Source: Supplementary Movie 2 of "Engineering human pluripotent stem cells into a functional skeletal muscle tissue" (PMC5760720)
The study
The authors derive myogenic progenitors from human pluripotent stem cells (paraxial mesoderm induction, then doxycycline-inducible Pax7 with a GFP reporter, then sorting). They embed the progenitors in a fibrin-based hydrogel to form cylindrical 3D muscle bundles ("iSKM bundles"), cast in wells 7 mm long and 2 mm in diameter and held at their ends by a frame, and test structure and function in culture and after implantation in mice.

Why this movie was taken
It is part of the functional testing of bundles in culture, at 2 weeks in doxycycline-free, serum-free differentiation medium. Cells carry the calcium sensor GCaMP6 under the muscle promoter MHCK7 (shown in grey; brighter when intracellular calcium rises). The movie covers recordings without stimulation and with electrical stimulation; the paper uses 10 ms pulses and reports 1 Hz and 20 Hz. Text cards appear, the first reading "Spontaneous contractions". In the last frame the bundle runs vertically. The cell line (H9 or TRiPS), playback speed and exact stimulation in each segment are not confirmed; no scale bar or clock is visible in the frames checked.

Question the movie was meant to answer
How do the bundle and its calcium signal behave over time without stimulation and under electrical stimulation?

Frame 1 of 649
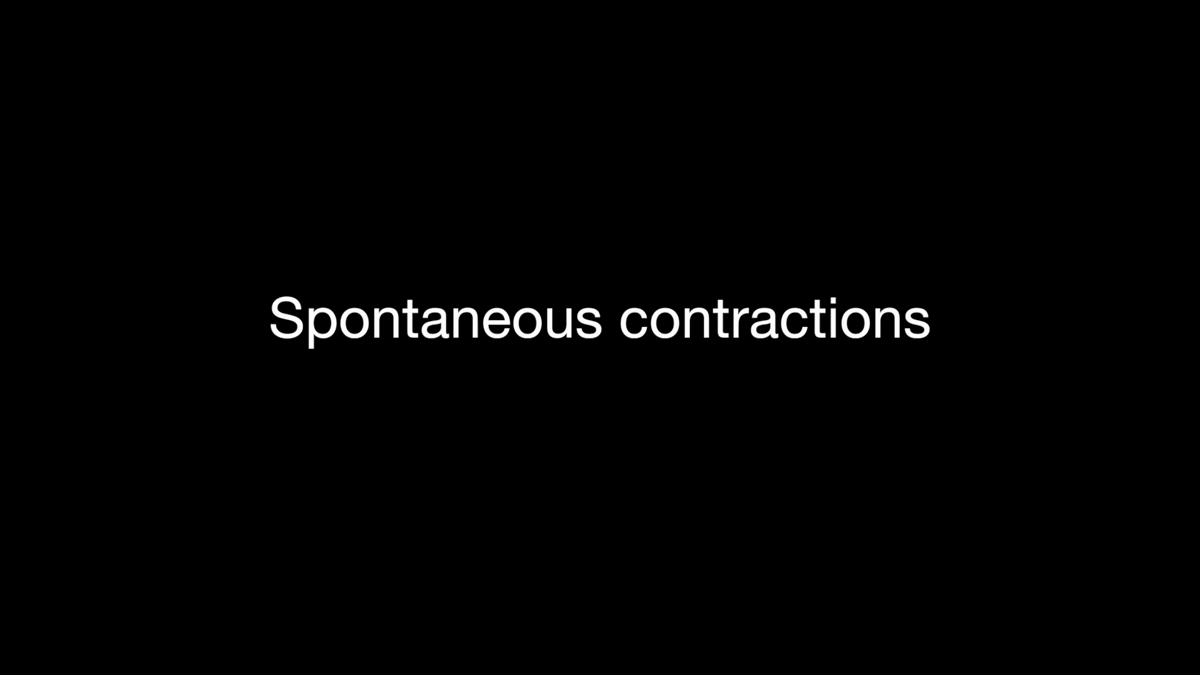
The system is a small engineered human skeletal muscle: myogenic progenitors made by Pax7 induction in pluripotent stem cells, set in a fibrin-based gel that is held at both ends. In such bundles the progenitors typically leave the cell cycle, fuse into multinucleated myotubes and align along the line of tension, and two weeks of differentiation without doxycycline should favour this. In skeletal muscle, depolarisation of the membrane is sensed by the L-type channel Cav1.1, which opens ryanodine receptors in the sarcoplasmic reticulum. The released calcium binds troponin, letting myosin pull on actin, and SERCA pumps then return it to the store so the fibre relaxes. GCaMP6 reports that calcium rise, and the MHCK7 promoter largely limits the sensor to differentiated muscle cells.

The experiment first asks whether myotubes fire unprompted. Adult fibres wait for a motor neuron, but cultured, non-innervated myotubes often depolarise on their own, probably reflecting immature membrane excitability. Electrical pulses then test whether the myotubes respond together, and whether calcium transients stay separate or fuse as pulse rate rises.

The bundle's present state is unknown: only the card "Spontaneous contractions" is shown, announcing the unstimulated recording, with no tissue or GCaMP6 signal yet visible.

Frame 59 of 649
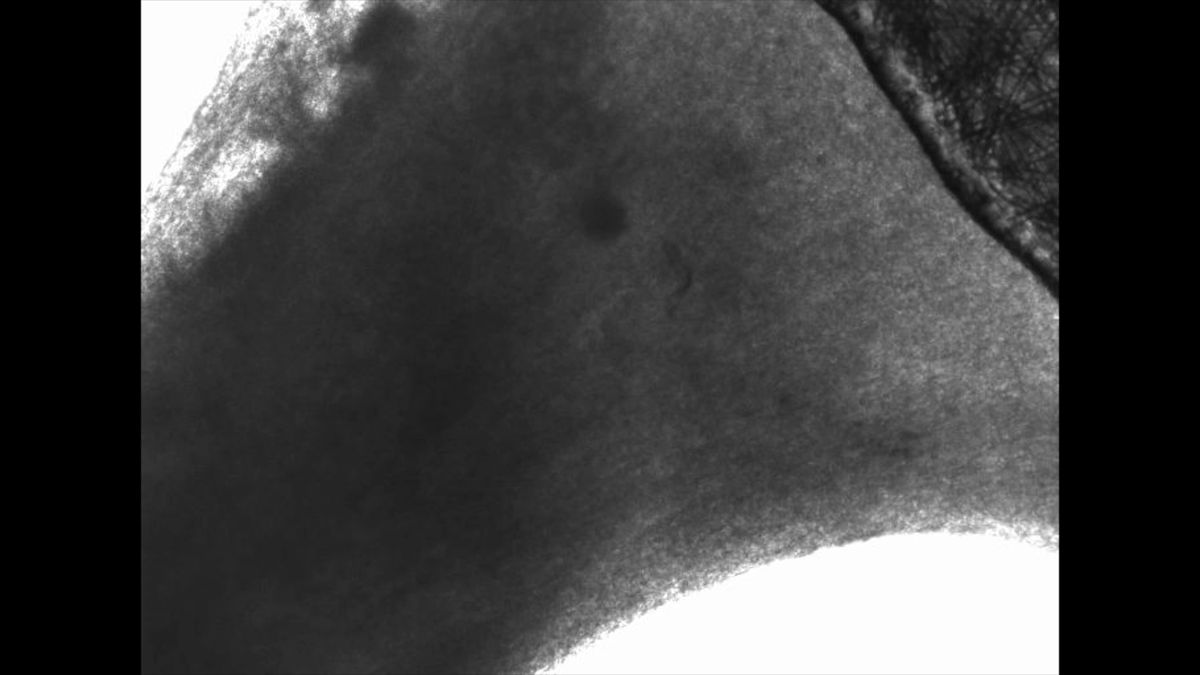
The engineered muscle is now visible as a dense, continuous tissue, apparently near one of its anchored ends: it abuts a fibrous mesh, probably part of the frame that holds the bundle. Its free margin curves inward, as expected when cells pull on a compliant fibrin gel pinned at its ends. In similar engineered muscles, myogenic cells compact the gel through actomyosin traction, and the resulting passive tension guides myotubes to align and gives their sarcomeres something to pull against. Faint streaks run roughly along the free margin, consistent with such alignment, but individual myotubes cannot be resolved.

The view appears to be transmitted light, so the dark regions reflect thick tissue rather than low GCaMP6 calcium. Spontaneous activity would have to show here as movement, and this single tissue view cannot yet show whether the myotubes are contracting.

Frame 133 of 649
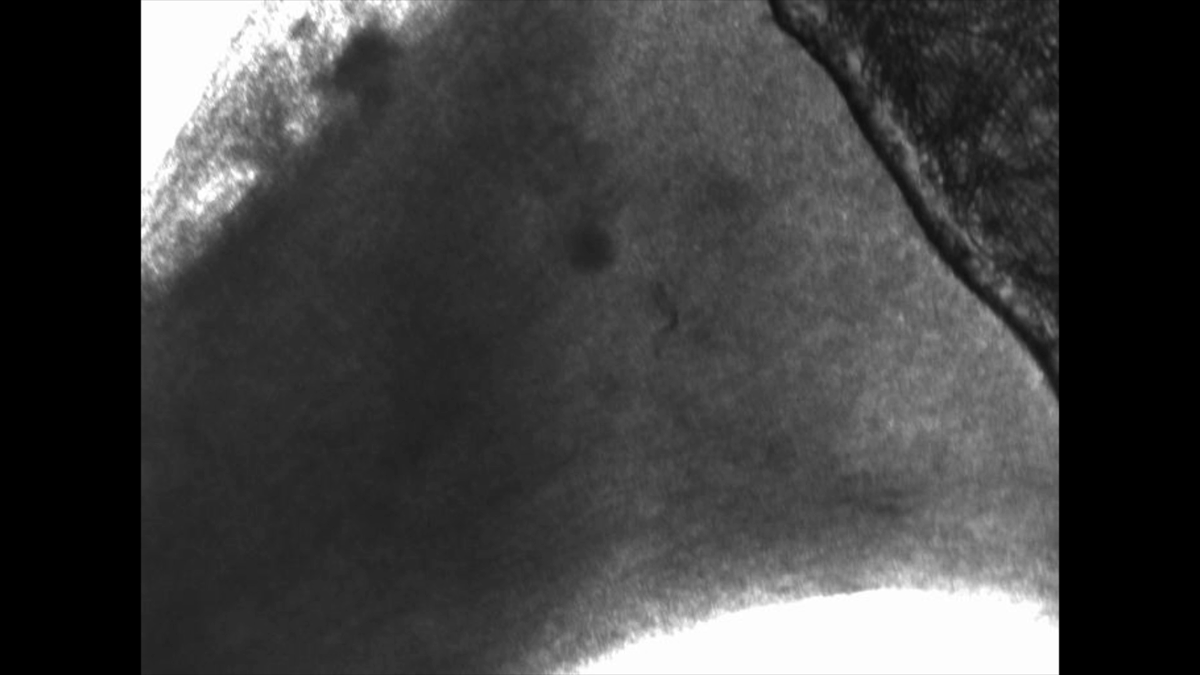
The engineered muscle is moving without stimulation, as the card announced. It stays still until about frame 80; then tissue near the curved free margin travels first and furthest, about twice as far as the opposite flank. By frame 97 the distance from mid-tissue to the region near the margin has shortened by about 8%, while the distance from that region to the mesh edge has lengthened by about 11%. One region therefore seems to shorten and stretch its neighbour, which sample drift would not do, although tilting could add to it. The tissue then swings back past its starting place, away from the margin, and is now travelling fast toward the margin again, with fine texture smeared along its path. The mesh is carried too, probably because the anchor is compliant.

Such tissue-scale movement needs many myotubes shortening in overlapping time, with force passed through the matrix. Unprompted membrane depolarisation releasing stored calcium is the likely trigger. The changing direction hints at variable recruitment, but contraction cannot yet be told from recoil, and neither rhythm nor calcium can be read here.

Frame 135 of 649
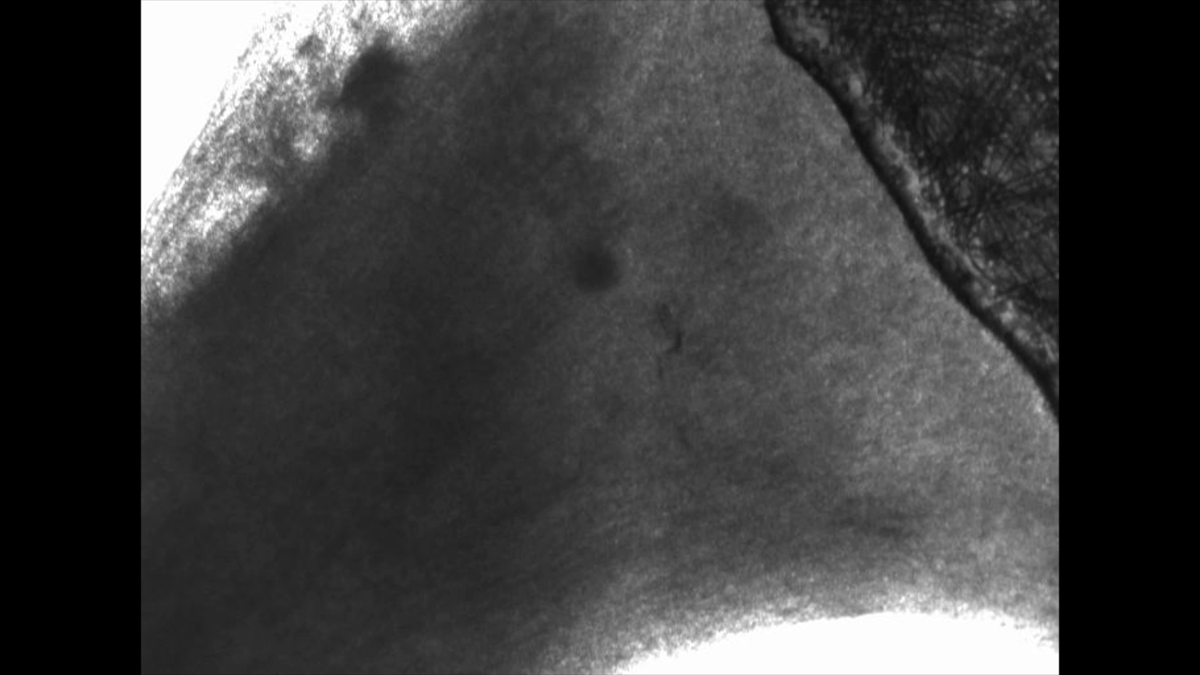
The bundle is in one fast stroke of its unstimulated twitching, and the whole anchored end is carried along. Tissue landmarks move together toward the curved free margin, and the margin and mesh travel about as far. The mesh fibres and tissue texture, smeared along this direction a moment ago, are now sharp, so the stroke has slowed or paused.

This near-uniform travel shows much less local deformation than the earlier excursion. Shortening is therefore probably strongest elsewhere along the bundle, with myotubes pulling this end and its compliant anchor through the shared matrix. The far flank and the mesh edge also seem to draw slightly closer together, which hints at active contraction rather than recoil, but two frames cannot settle the phase. A jolt to the sample could produce similar travel. If this is shortening, the pause would be where released calcium is being pumped back by SERCA and force stops rising, though no calcium signal is visible here.

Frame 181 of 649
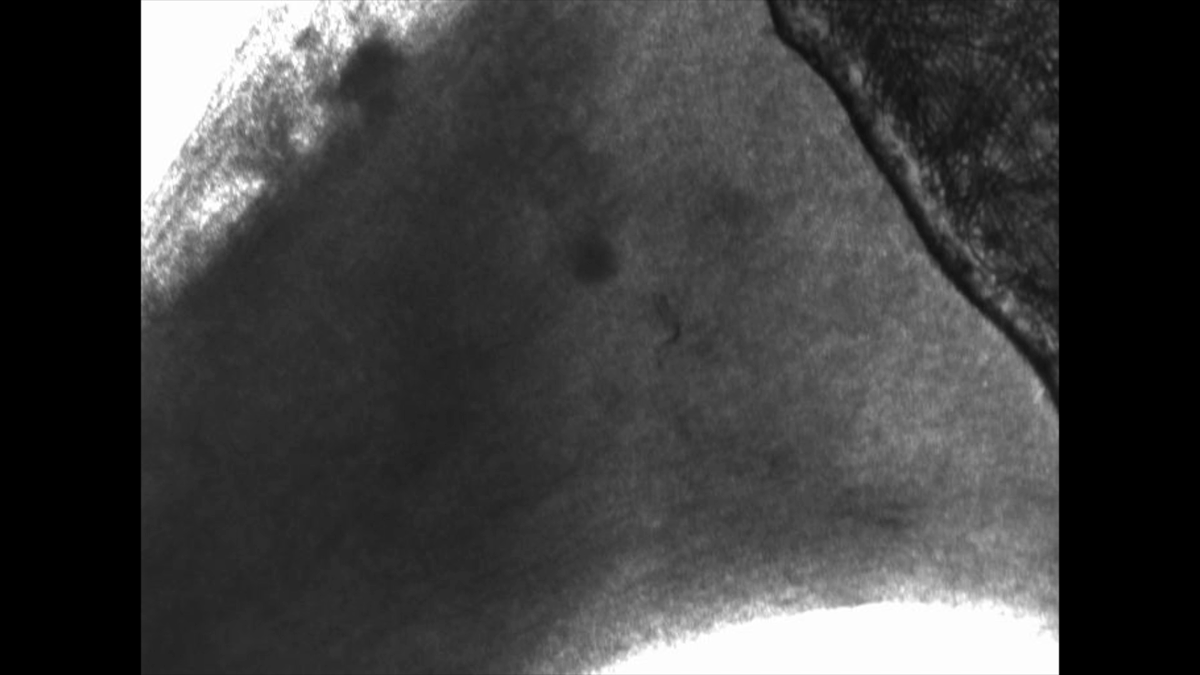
The bundle finishes its fast stroke toward the curved free margin by about frame 137, then drifts part of the way back. Mid-tissue gives up about a third of its travel toward the margin, the opposite flank about half, and the mesh edge much less. The tissue is therefore still being strained while the whole end slows. A slow partial return could be cross-bridges detaching as SERCA re-stores calcium, or creep of the matrix and anchor; without a calcium signal these cannot be separated.

From about frame 158 no new muscle activity is shown, because the clip runs backward through the frames just seen: frame 173 repeats frame 141, and frame 179 repeats frame 137. The tissue's apparent return toward the margin, and the excursion now beginning with smeared texture, are the earlier drift and stroke in reverse. They are evidence neither of elastic recovery nor of a second twitch.

The clip does not mark which pass runs in true time order. The first starts from still tissue, but the stroke begins abruptly and slows in the second, which would suit a contraction. Twitch rate, and which stroke is shortening, remain unknown.

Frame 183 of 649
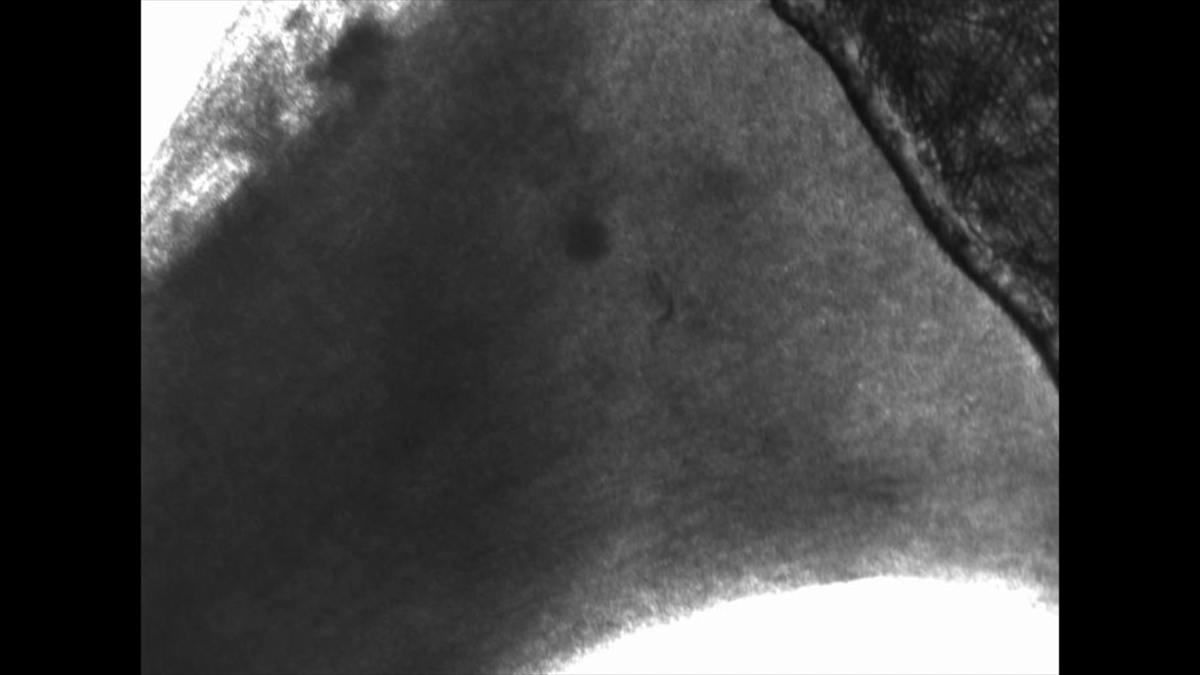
The bundle does nothing new in this interval: the clip is still running backward through the fast stroke, and frame 183 repeats frame 131. Tissue that now appears to be drawn away from the curved free margin was carried toward it in the first pass, so this is not a second unprompted twitch.

The pattern of movement still tells something, because it does not depend on time order. The mesh edge, the tissue near the free margin and the opposite flank all travel within about a tenth of the same distance, so most of this stroke is the anchored end being carried as one piece. Little of the shortening behind it happens in view; myotubes farther along the bundle probably pull this end and its compliant anchor through the shared matrix. The travel is far too fast for gel compaction, although a jolt to the sample could also move the end this uniformly. Whether the stroke is active shortening or recoil cannot be decided from a clip played both ways, and calcium is not visible.

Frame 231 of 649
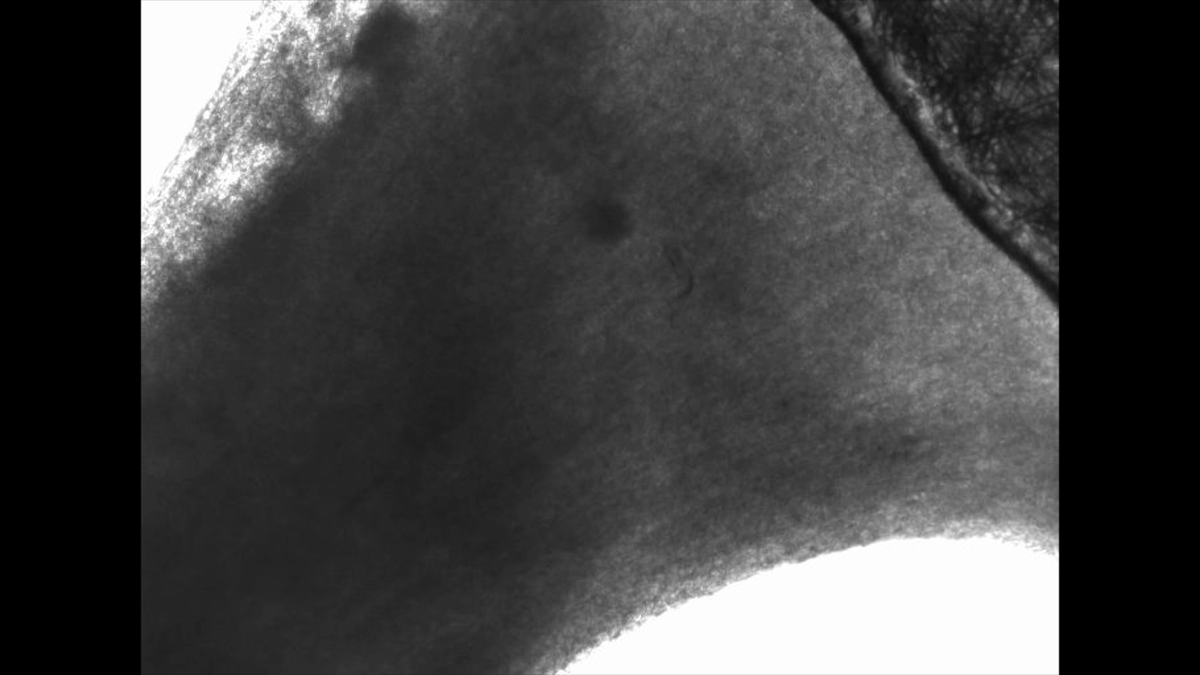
The muscle completes no second twitch here. The clip carries on backward through its first half, so frame 203 repeats frame 111 and frame 229 repeats frame 87, and the bundle appears to undo its earlier excursions one by one until it is almost back at its starting place. The apparent partial relaxation and renewed pull are therefore reversed footage and cannot be read as residual tension, uneven calcium clearance or a new twitch.

Read without a time arrow, the same frames confirm that the tissue deforms as well as moves. When the whole end is displaced furthest from the margin, the flank lies about 7% farther from the mesh edge than at rest. When it lies toward the margin in the next excursion, mid-tissue and margin tissue are about 8% closer together. Different regions are strained at different moments, which fits groups of myotubes shortening out of step and pulling on one another, although tilting could contribute. Only one bout of movement has been recorded, so it says nothing about how regularly the myotubes fire, and calcium is not visible.

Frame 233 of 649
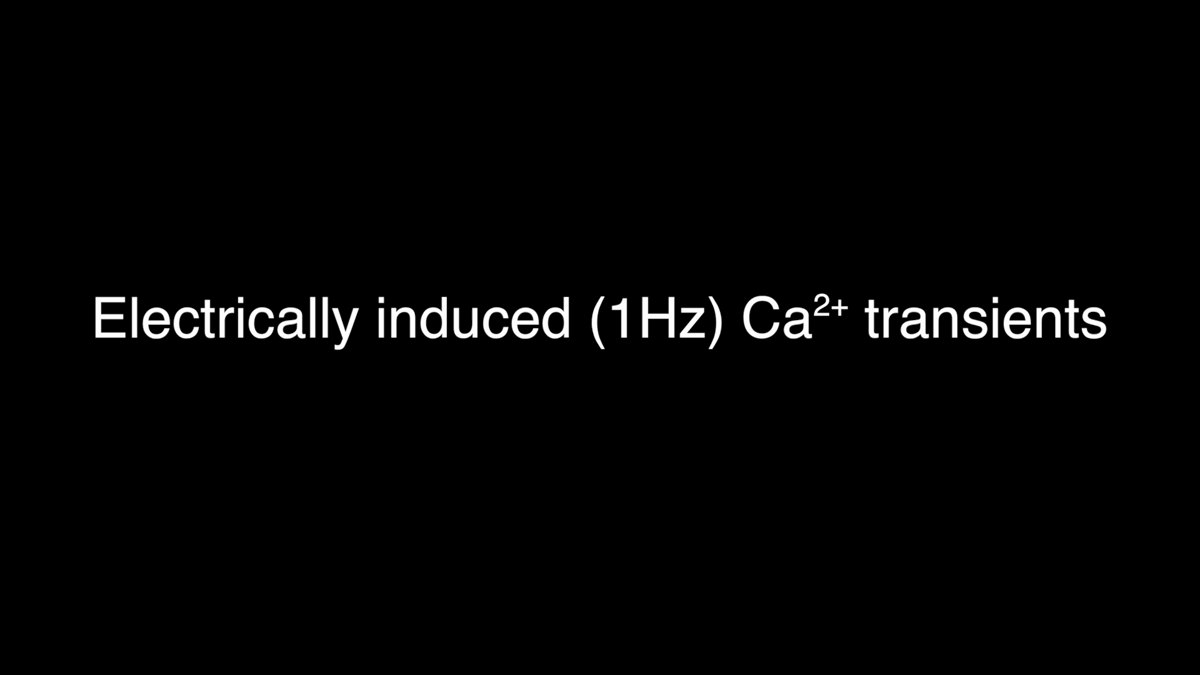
The unstimulated recording ends as the backward replay nears the resting position it began from, so it shows nothing about how the muscle recovers. It gave one bout of uneven movement, played both ways, but never the calcium behind it. The new card announces calcium transients induced at 1 Hz; no tissue or GCaMP6 signal is visible yet, so nothing can be said about the response.

The trigger now changes from each myotube's own unstable membrane to an external field, which should depolarise many myotubes at once. If their Cav1.1-ryanodine receptor coupling works, GCaMP6 should brighten across the bundle with each pulse, rather than in scattered groups. In skeletal muscle, one second is normally ample for SERCA to re-store calcium, so transients should stay separate, although GCaMP6 releases calcium slowly and can stretch the apparent decay. Missed pulses would suggest poor excitability or release, extra flashes would suggest continuing spontaneous firing, and a raised baseline could mean slow re-uptake.

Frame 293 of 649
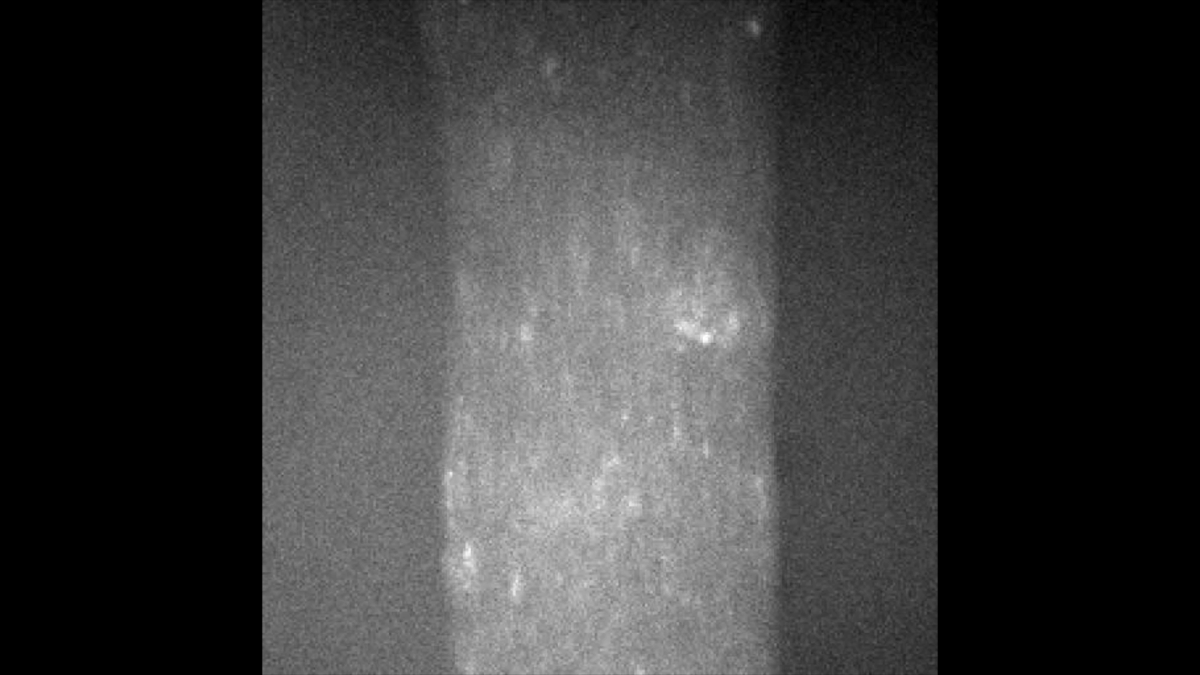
The myotubes now report their calcium for the first time, and most of the bundle is probably at or near rest between pulses. GCaMP6 signal is dim and diffuse, only modestly above the surrounding background, with no bundle-wide flash. One frame cannot establish a resting level, though, so a weak response or the tail of a transient remains possible.

Faint streaks run along the bundle between its nearly parallel margins. They support the earlier suggestion that myotubes align with the tension between the anchors, although single fibres still blur together through the thick tissue.

A few small patches stand out, including a cluster near one margin. These may be cells holding high calcium, such as stressed or dying ones, or cells firing on their own, but strong sensor expression or autofluorescence would look the same. If the pulses recruit the myotubes together, the dim tissue between these patches should brighten and fade as a whole.

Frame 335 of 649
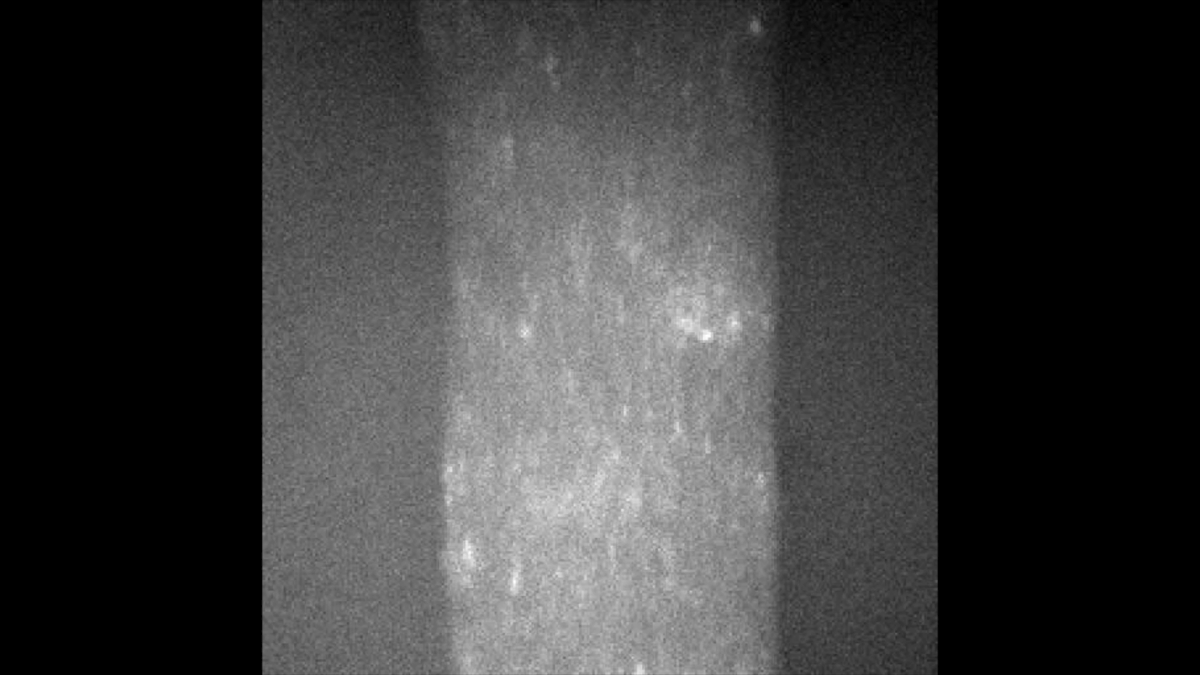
The myotubes fire together: one calcium transient sweeps GCaMP6 up across the whole visible bundle, then back almost to its dim starting level. This supports resting calcium in the last note. Such collective brightening is what a field pulse recruiting many myotubes should produce, probably through Cav1.1 opening ryanodine receptors, although no pulse marker confirms the timing.

Calcium leads movement. GCaMP6 is already rising while landmarks stay in place; near its peak they shift along the bundle's long axis and the bundle widens slightly, as expected of shortening. The tissue then returns nearly to its starting position. The signal falls more slowly than it rises, consistent with SERCA re-uptake plus slow calcium release from the sensor.

Elongated streaks brighten along the axis, strengthening the case for aligned myotubes. One patch stays conspicuous later than its neighbours, perhaps through delayed firing or slower re-uptake. The cluster near the margin remains bright throughout, so strong expression, autofluorescence or chronically high calcium fits better than intermittent firing.

